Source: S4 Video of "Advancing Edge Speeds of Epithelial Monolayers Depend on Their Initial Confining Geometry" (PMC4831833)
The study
The authors grow sheets of two epithelial cell lines, MCF7 (human breast cancer) and MDCK (a control epithelial line), to confluence inside circular, square or cross-shaped openings in a PDMS stencil on collagen I coated plastic dishes. They peel the stencil off and film the cells, using particle image velocimetry and cell tracking to measure movement in different parts of each shape.

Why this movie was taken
It shows untreated MCF7 cells at the intersection, the region where the two arms of the cross meet and the boundary is concave. Companion movies show other shapes and other parts of the cross. Single panel, phase contrast, 10X objective, no fluorescent marker. Clock at top left in hours, from 00:00 (stencil removal) to 48:00. Images were acquired every 10 min; companion movies are given as 2 h 40 min per frame, but the interval in this file is unsure. Scale bar 200 µm.

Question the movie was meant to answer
How do the cells and the edges of the sheet at the intersection behave over 48 h after the stencil is removed?

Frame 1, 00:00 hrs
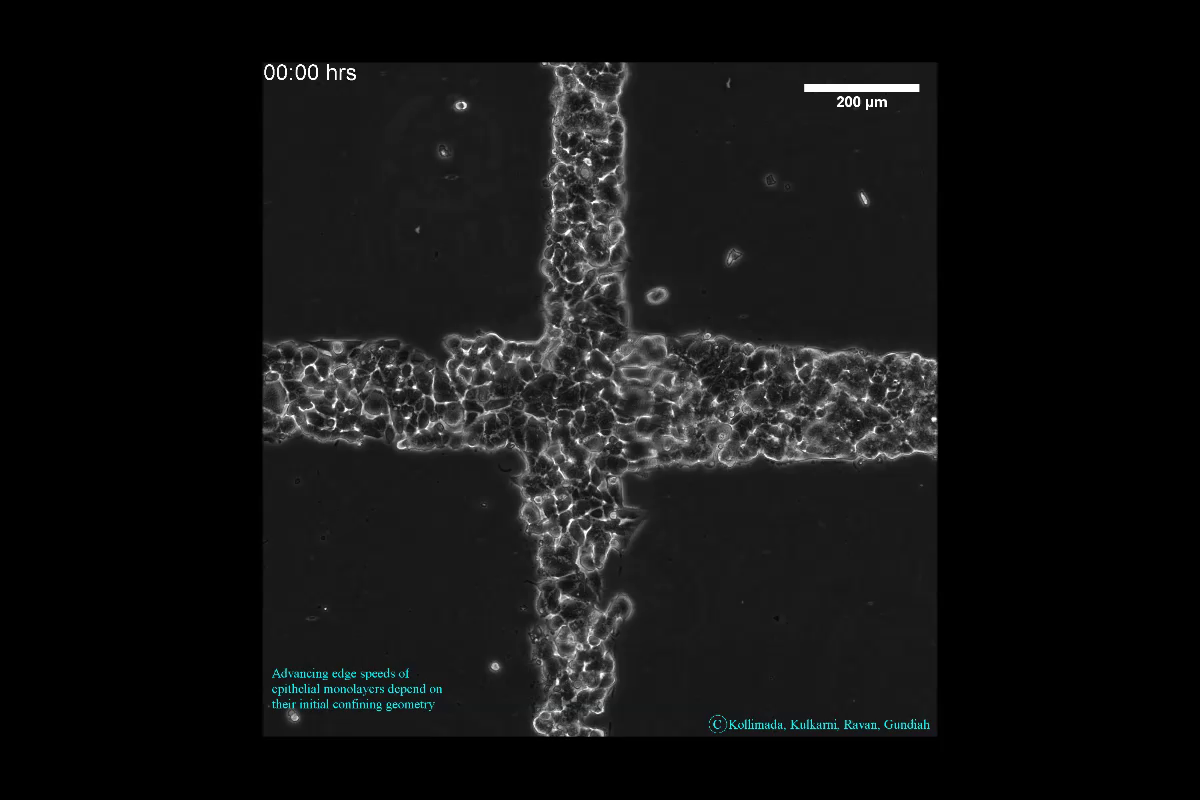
MCF7 cells are breast carcinoma cells that still behave as an epithelium: E-cadherin junctions, coupled to actin, hold neighbours together, while integrins grip the collagen I beneath. Until now the stencil wall has stopped the sheet from spreading. Its removal gives the border cells a free edge and bare collagen. In other epithelia, such cells extend Rac-driven lamellipodia and pull on their followers through the junctions, while division adds cells behind them. Actomyosin tension along the edge can also help to draw a concave border forward; around gaps in other epithelia, actomyosin cables are thickest where the edge is concave (PMC4510701). The experiment asks how these processes play out where two arms meet and each inner corner is flanked by two edges facing the same gap.

At release the cells are still packed in the cross they were moulded into, with arms roughly 130–190 µm wide, only several cells across. Bright phase boundaries between small, polygonal or rounded cells suggest a crowded, fairly tall sheet. A blurred strip beside the junction smears the cells in one direction, in line with an arm's edge, so it may be a mark in the dish or an image seam and says little about cell height. Most of the border is compact, without broad lamellipodia, so spreading has barely begun. A pointed projection and a rounded lobe on the lower arm are exceptions, perhaps left by peeling or leakage under the stencil. The four corners remain open, with only slight rounding at some.

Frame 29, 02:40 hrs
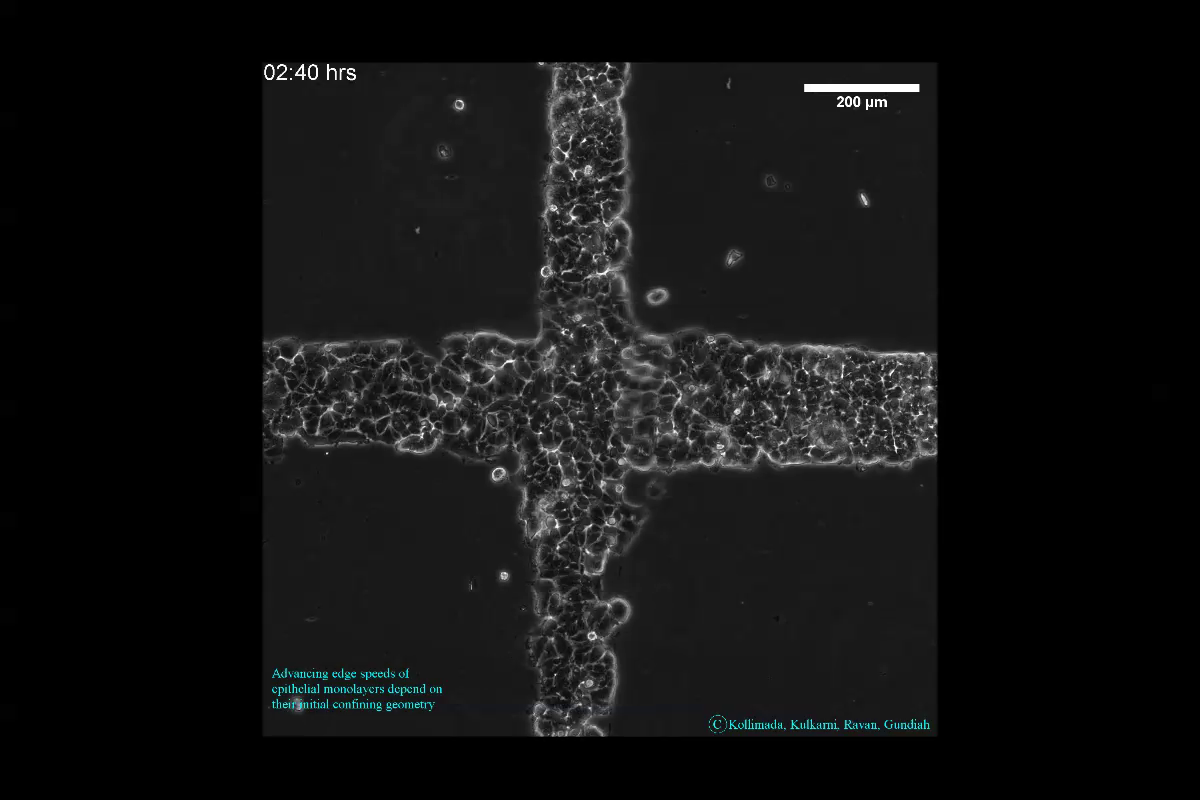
The sheet is settling back onto its substrate and sealing its contacts before it spreads much. Across the arms, the thick bright seams between cells have thinned into a finer, more continuous polygonal network. In phase contrast, this suggests that cells are flattening and closing gaps, probably as cadherin junctions and collagen adhesions recover from the peeling. A focus difference could add to the effect.

Border cells have moved only a little: most straight edges have shifted by roughly 10 µm or less. The clearest gains are local. At the lower-left inner corner, border cells extend a thin, flat margin that begins to slope across the angle, and the pointed projection on the lower arm has broadened into a flat, lamella-like sheet. This fits early Rac-driven protrusion; a contractile actin cable cannot be judged without a label.

Small round bright cells now dot the sheet, and one lies just outside that corner. They could be mitotic, extruded or loose cells.

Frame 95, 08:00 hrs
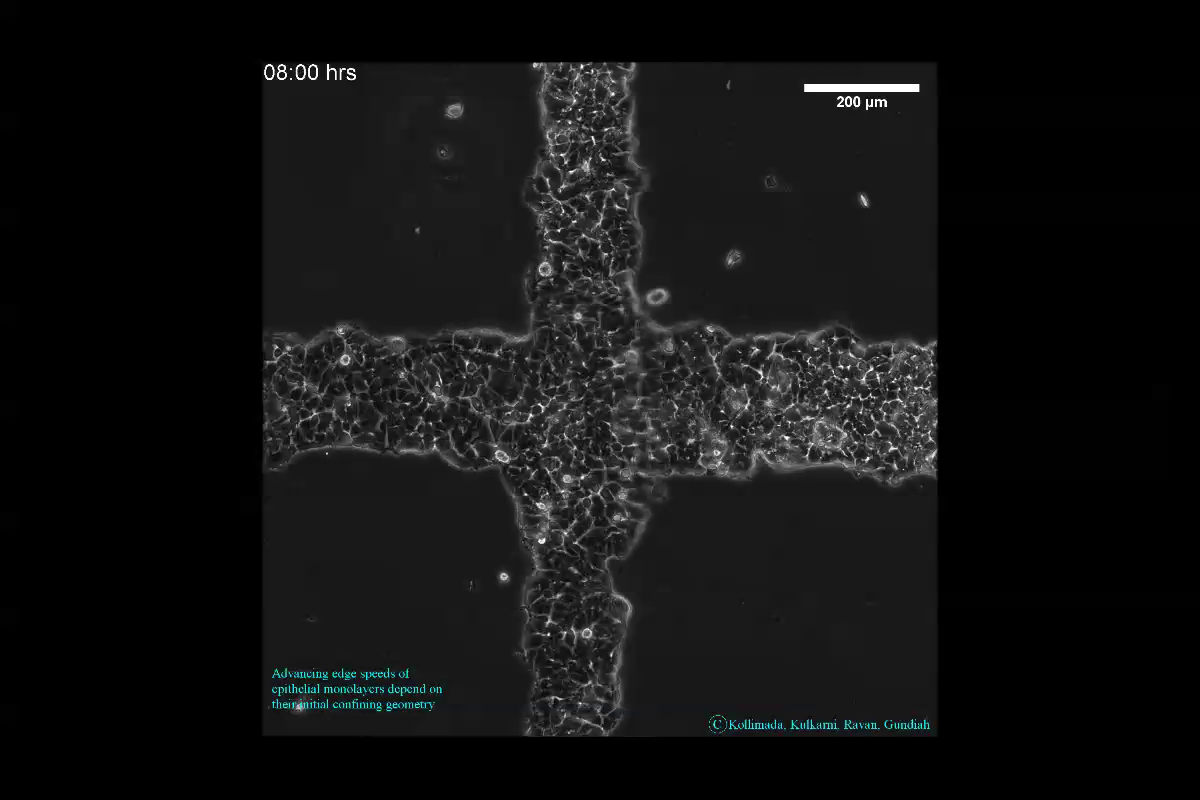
The sheet has moved from settling to active spreading: border cells along most edges now creep onto bare collagen and stay joined to their neighbours. The upper arm's edges advance roughly 10–20 µm each (2–4 µm/h), most near the junction and at a fairly even pace through the interval. The border becomes scalloped, so small groups of cells probably protrude at different rates, with crawling and flattening supplying the early gain.

Spreading cells merge irregularities. Those below the junction fill much of the recess between the lower arm and its former rounded lobe, while the projection stays attached and the angle above it fills in. The loose cell outside the lower-left corner first touches the sheet, then lies within its margin, probably through adhesion. That corner now slopes more gently, whereas the upper-left remains sharp, so corners do not close uniformly.

The blurred strip beside the junction keeps its place while the cells around it shift, so it probably belongs to the dish or the image and does not report flattening. Several round cells persist at three successive clock times, favouring loose or dying cells over single mitoses.

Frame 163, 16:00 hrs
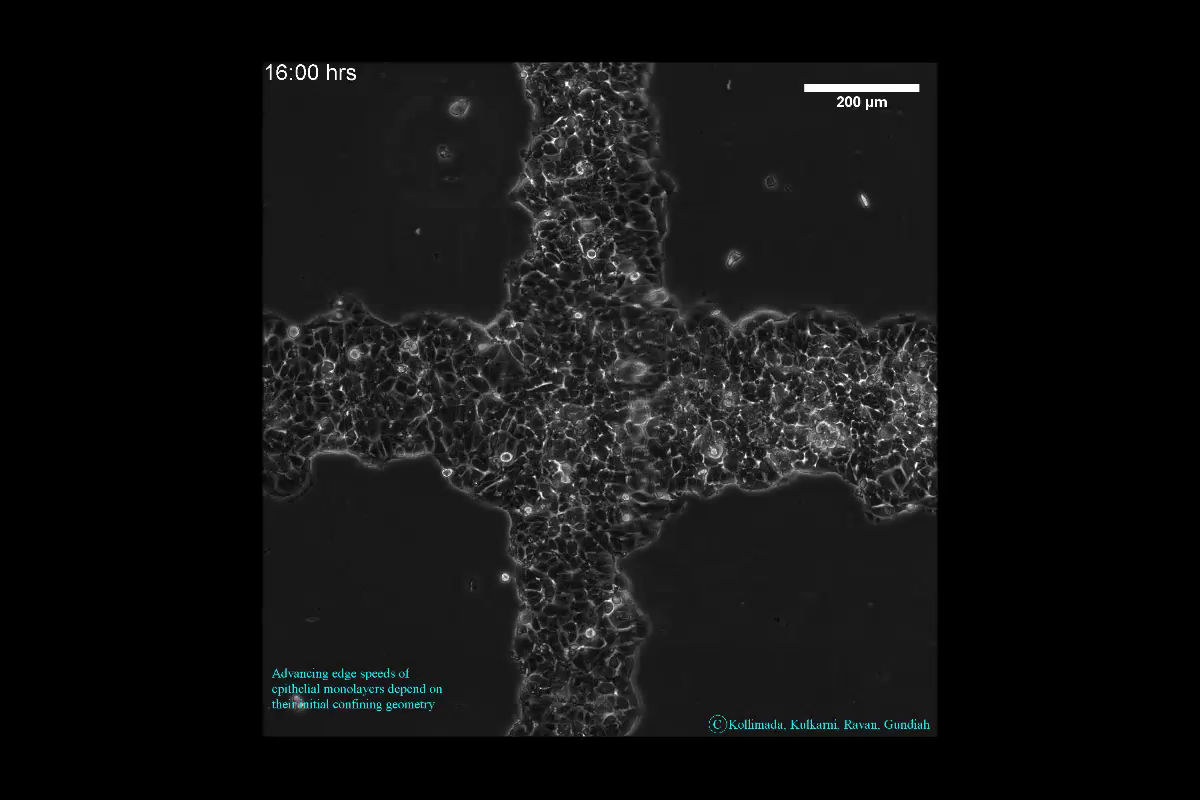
The sheet is now spreading steadily as a cohesive epithelium, with adhesion holding it together while border cells crawl outward. The upper arm's right edge gains roughly 35–40 µm (about 5 µm/h) and its left edge 20–25 µm (about 3 µm/h), so its two sides already differ. The arm's interior shows no coarser mesh of cells than before, so flattening alone probably does not supply the added area; division probably contributes, though I cannot identify individual divisions.

Neighbouring border groups diverge: lobes on the lower edges of both side arms push out roughly 60 µm while nearby stretches move only 10–20 µm. Such fingering suggests local differences in traction or supply of cells.

At the lower-left corner, cells advance about 40 µm or more across the angle while the adjacent straight edges move 13–24 µm, faster than two fronts simply meeting would carry it, consistent with crowding from both sides or edge tension. The lower-right recess also fills, and the upper-left corner becomes blunter. At the upper right, the border meets the loose cell by 10:40 and surrounds it by 16:00.

Rounded, out-of-focus shapes beside the junction lie in the same blurred strip, so they cannot be read as raised or overlying cells.

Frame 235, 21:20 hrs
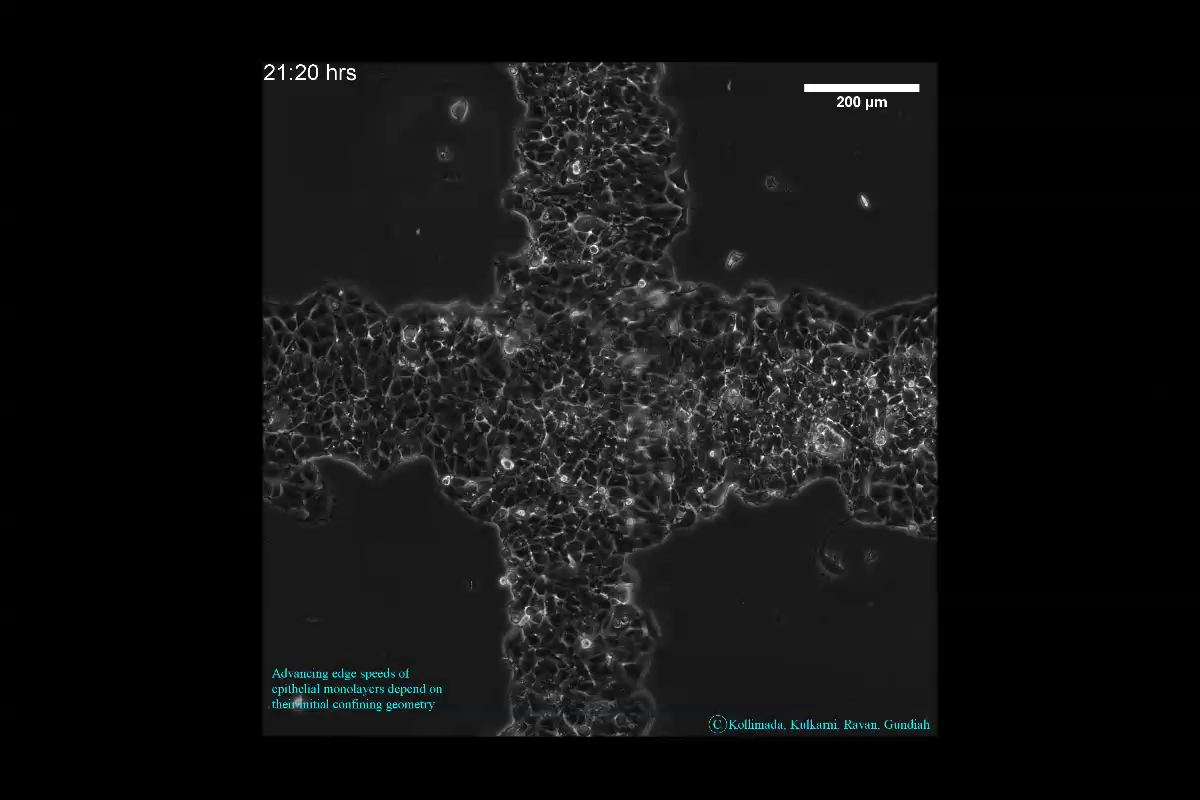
The sheet keeps spreading as a cohesive epithelium, but border cells now differ strongly in how far they carry it. The upper borders of both side arms gain roughly 20–45 µm and the right arm's lower border about 20–25 µm. Beneath the left arm, the recess beside the lower lobe hardly moves although cells of that lobe spread another 30 µm or so, so local traction or cell supply probably matters as well as arm shape.

At the junction, cells in the upper-right angle climb about 45 µm, and those in the upper-left about 35 µm, mostly after 18:40. Both angles move outward yet stay distinct, so the upper-left's earlier blunting did not last. The lower-left keeps filling as a smooth slope. Cells near the upper corners look broader with fainter seams, suggesting thinning as they spread, whereas the right arm's interior stays densely packed.

Cohesion is stretched at one point: beneath the right arm's lower lobe, a curled protrusion at 18:40 becomes a crescent farther out by 21:20, joined to the margin by a fine dark strand, with a second small body beside it. This is probably a border cell that has crawled ahead on a thin tether. The lower arm's left border reaches the loose cell beside it.

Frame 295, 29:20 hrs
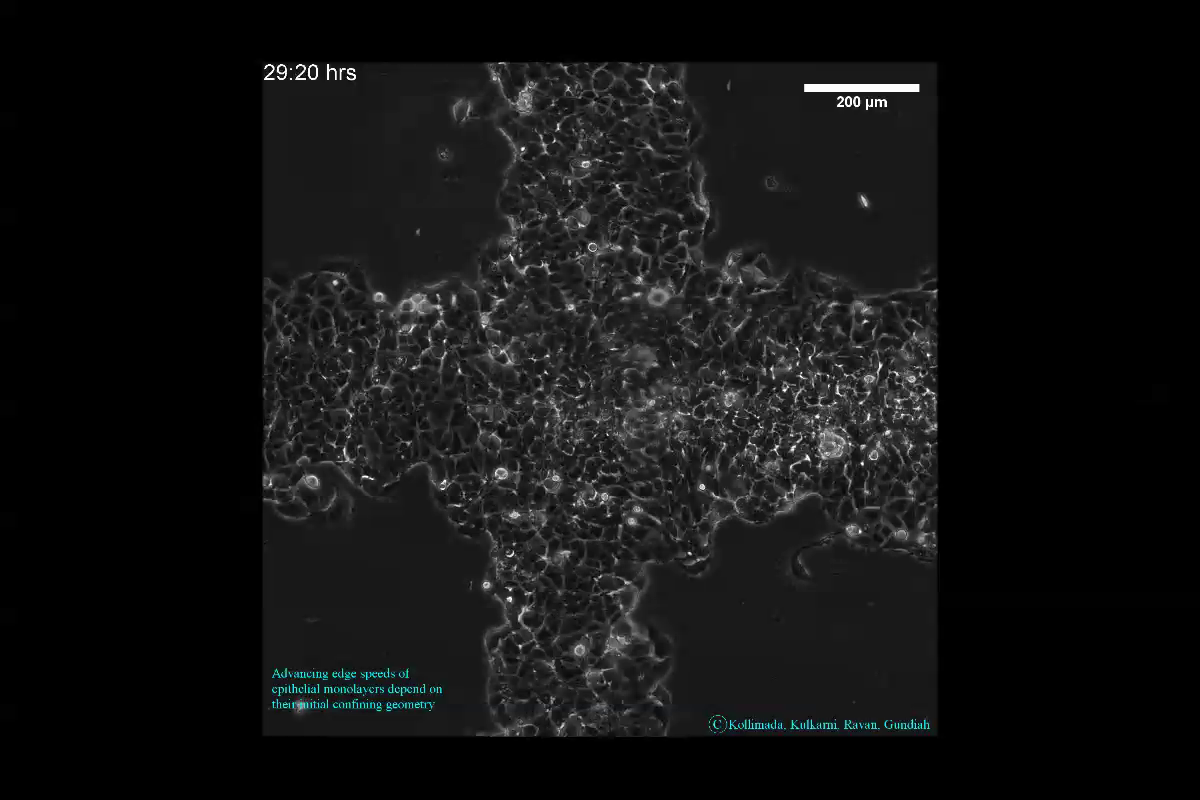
The sheet keeps widening without tearing or scattering, so junctions still balance the pull of its crawling border cells. The upper arm now spans roughly 330 µm, more than two and a half times its starting width. Cells in its root and the upper junction look broad and faintly outlined, yet the right arm's interior remains packed with small cells. Flattening and proliferation probably both supply area, though I cannot identify divisions.

The side arms now advance on both faces: their upper borders gain about 25–50 µm and their lower borders about 30–40 µm (3–6 µm/h). The exception is the notch beneath the left arm, whose deepest point barely moves. The upper arm's right border advances about 30–40 µm, whereas its left side gains less and mainly fills a recess. Cells in the lower-right angle push out a new lobe, up to about 80 µm, instead of smoothing the concavity, which argues for local crawling over a uniform purse-string.

The upper-right border reaches and incorporates a loose cell. Beneath the right arm, the curled protrusion remains joined to the sheet by its thin, branched strand, so it is tethered and has not left.

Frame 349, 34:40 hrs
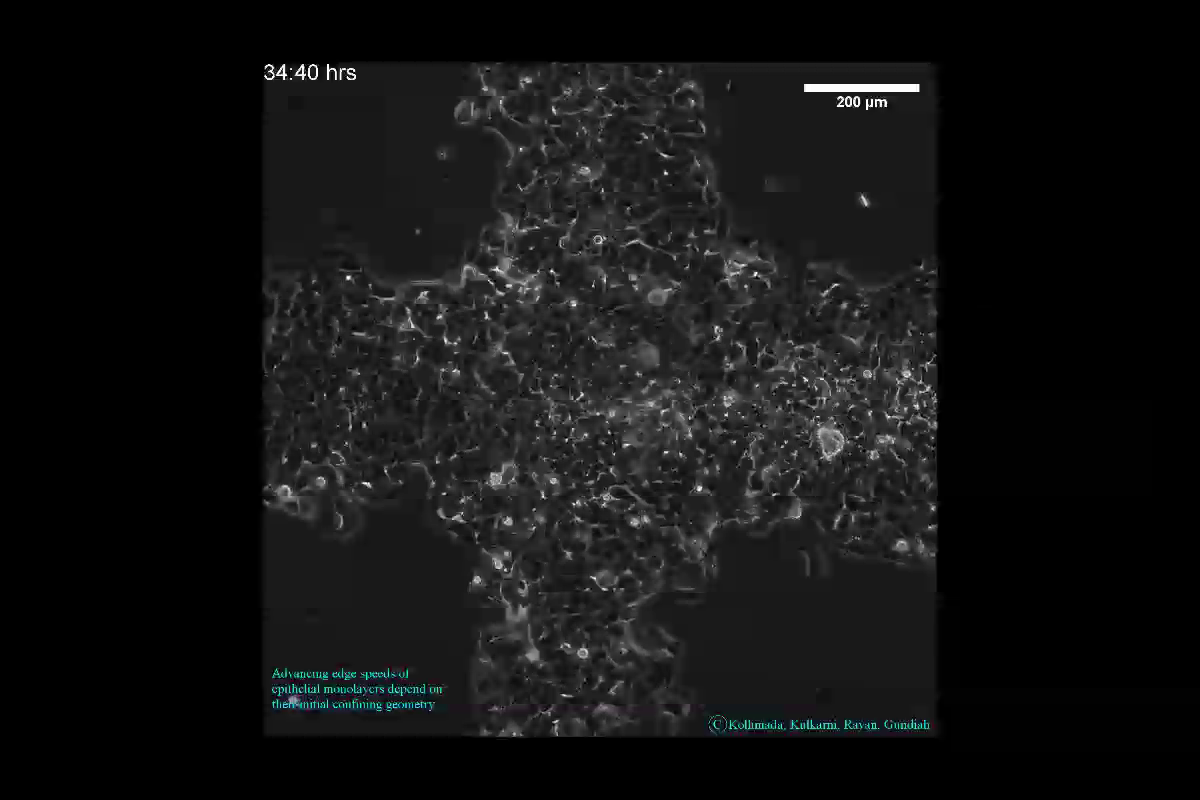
The sheet keeps spreading as one cohesive epithelium, and its border cells now fill several recesses while other concavities stay nearly still. The upper arm widens to about 360 µm, mostly through its right edge, which gains roughly 15–28 µm (3–5 µm/h) against less than 10 µm on the left, where the border reaches another loose cell.

Beneath the right arm, cells advance about 40–50 µm into the notch. On the left arm's upper border, the pocket that held rounded cells becomes a smoother margin, and cells in the adjoining corner climb farther. This could reflect crawling from both flanks, edge tension, or both. The notch beneath the left arm still hardly moves, so concavity alone does not set the speed. The right arm's upper border gains only about 15–20 µm, less than in the previous interval.

Compression now erases many seams, so their loss cannot be read as thinning or weakened junctions. The curled protrusion also fades, leaving its fate unclear.

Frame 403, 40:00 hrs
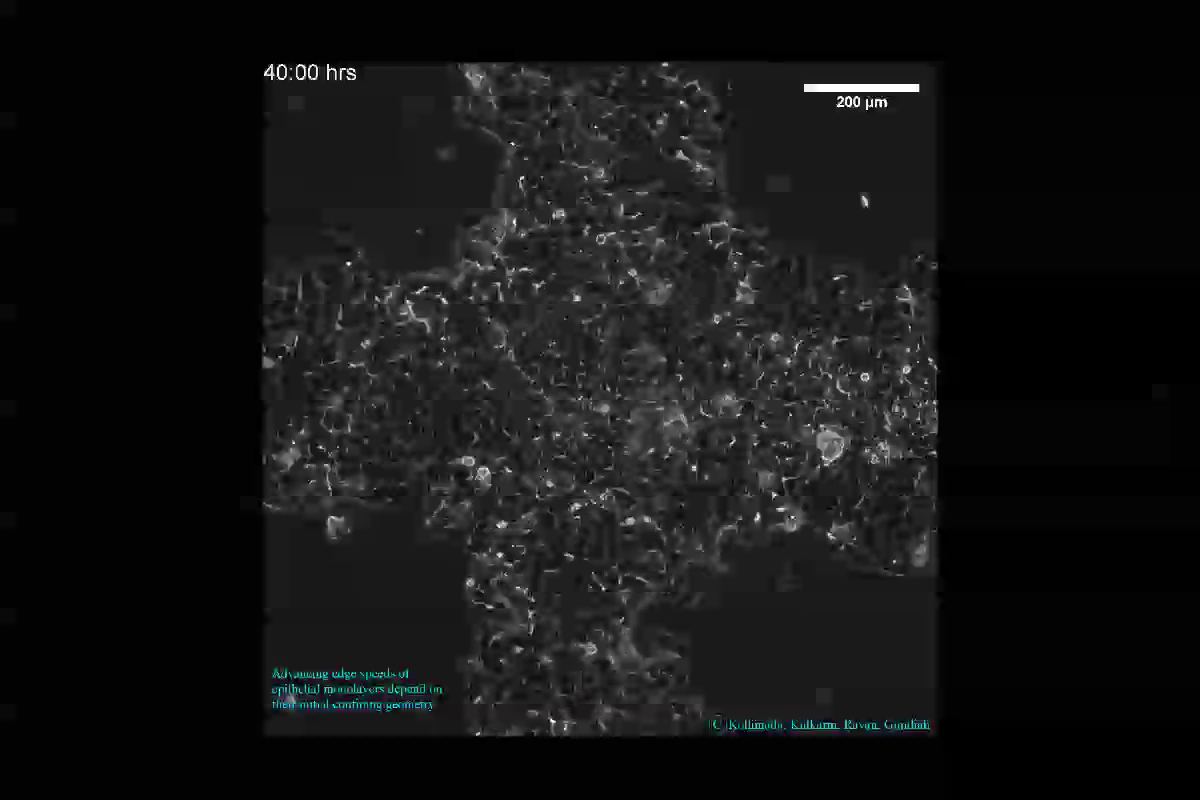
The sheet keeps spreading without tearing, and its largest advance is at a place that had long stood still. Cells fill the notch beneath the left arm, moving its deepest point roughly 50–60 µm, most of it by 37:20, and leave a straighter margin with one cell or cluster still projecting. Crawling from flanking fronts and edge tension could each straighten such a recess, and nothing here separates them. The heavily compressed picture limits how well the margin can be placed.

Elsewhere the gains are smaller. Cells in both upper angles move outward roughly 15–30 µm, while the upper arm's right border gains about 15–25 µm and its left flank hardly moves, widening the arm to around 380 µm. The dip in the right arm's upper border advances no more than about 20 µm and stays a dip, so one concavity fills while another, similar in depth, does not.

Near the lower-left corner, one round cell is followed by two touching round cells at 40:00. They may be daughters, but a second loose or dying cell would look alike. The bright clump in the right arm barely shifts, so it is probably multilayered or dying cells carried by a slow interior.

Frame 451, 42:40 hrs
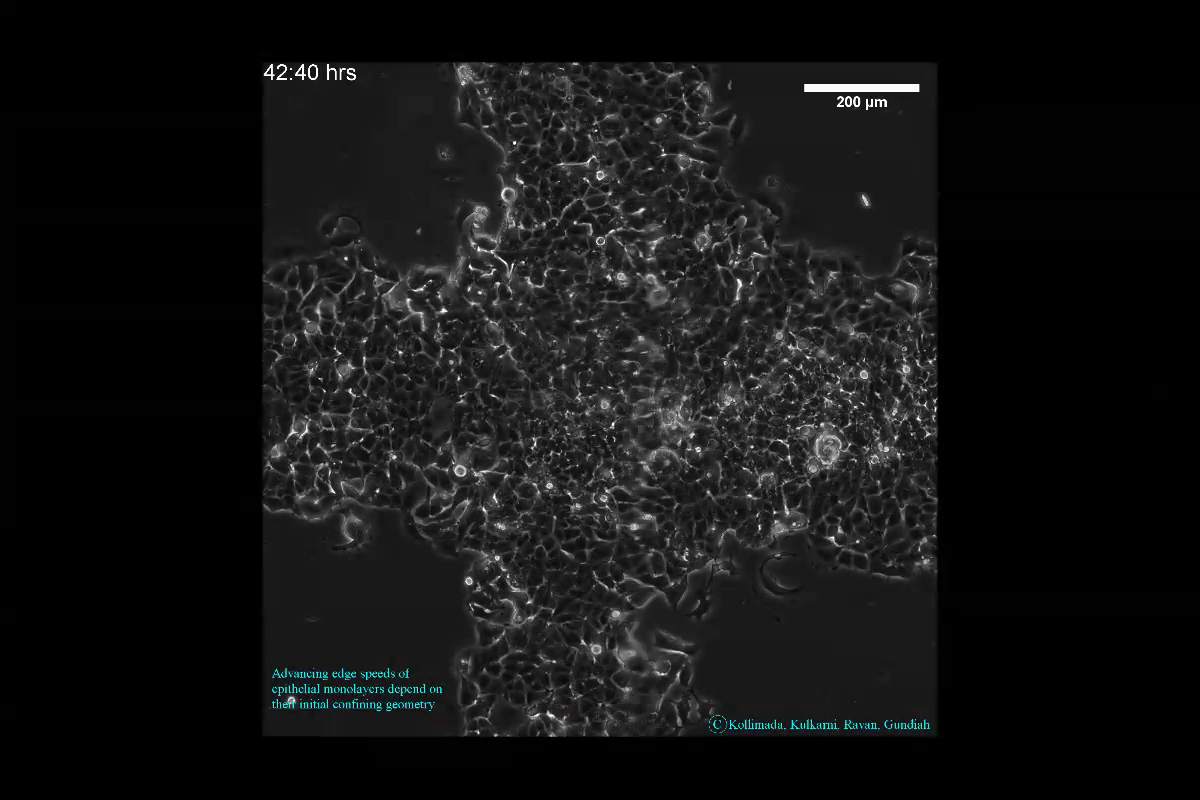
The sheet is still a cohesive epithelium that keeps its densest cells inside and its most spread cells outside. With compression cleared, intact seams outline nearly every cell, so junctions were not lost after 34:40. Cells in the lower junction and right arm remain small and crowded, while those in the upper arm and along many borders are broader. Border cells probably spread under their own traction, and little of that stretch reaches the core. The cell mesh of the interior is no coarser than soon after release although the visible sheet has nearly doubled in area, so cells have probably multiplied rather than only flattened.

Net advance is modest: the upper arm reaches about 395 µm wide. Its upper-right angle gains perhaps 20–40 µm, though the blurred earlier margin makes this uncertain. Border cells extend flat or curled processes, and beneath the right arm a thin crescent lies beyond the margin, probably a spread cell that is detached or finely tethered.

A dip about 50 µm deep remains in the right arm's upper border, between flanks that have both moved ahead of it. One round cell replaces the touching pair near the lower-left corner, leaving division unproven.

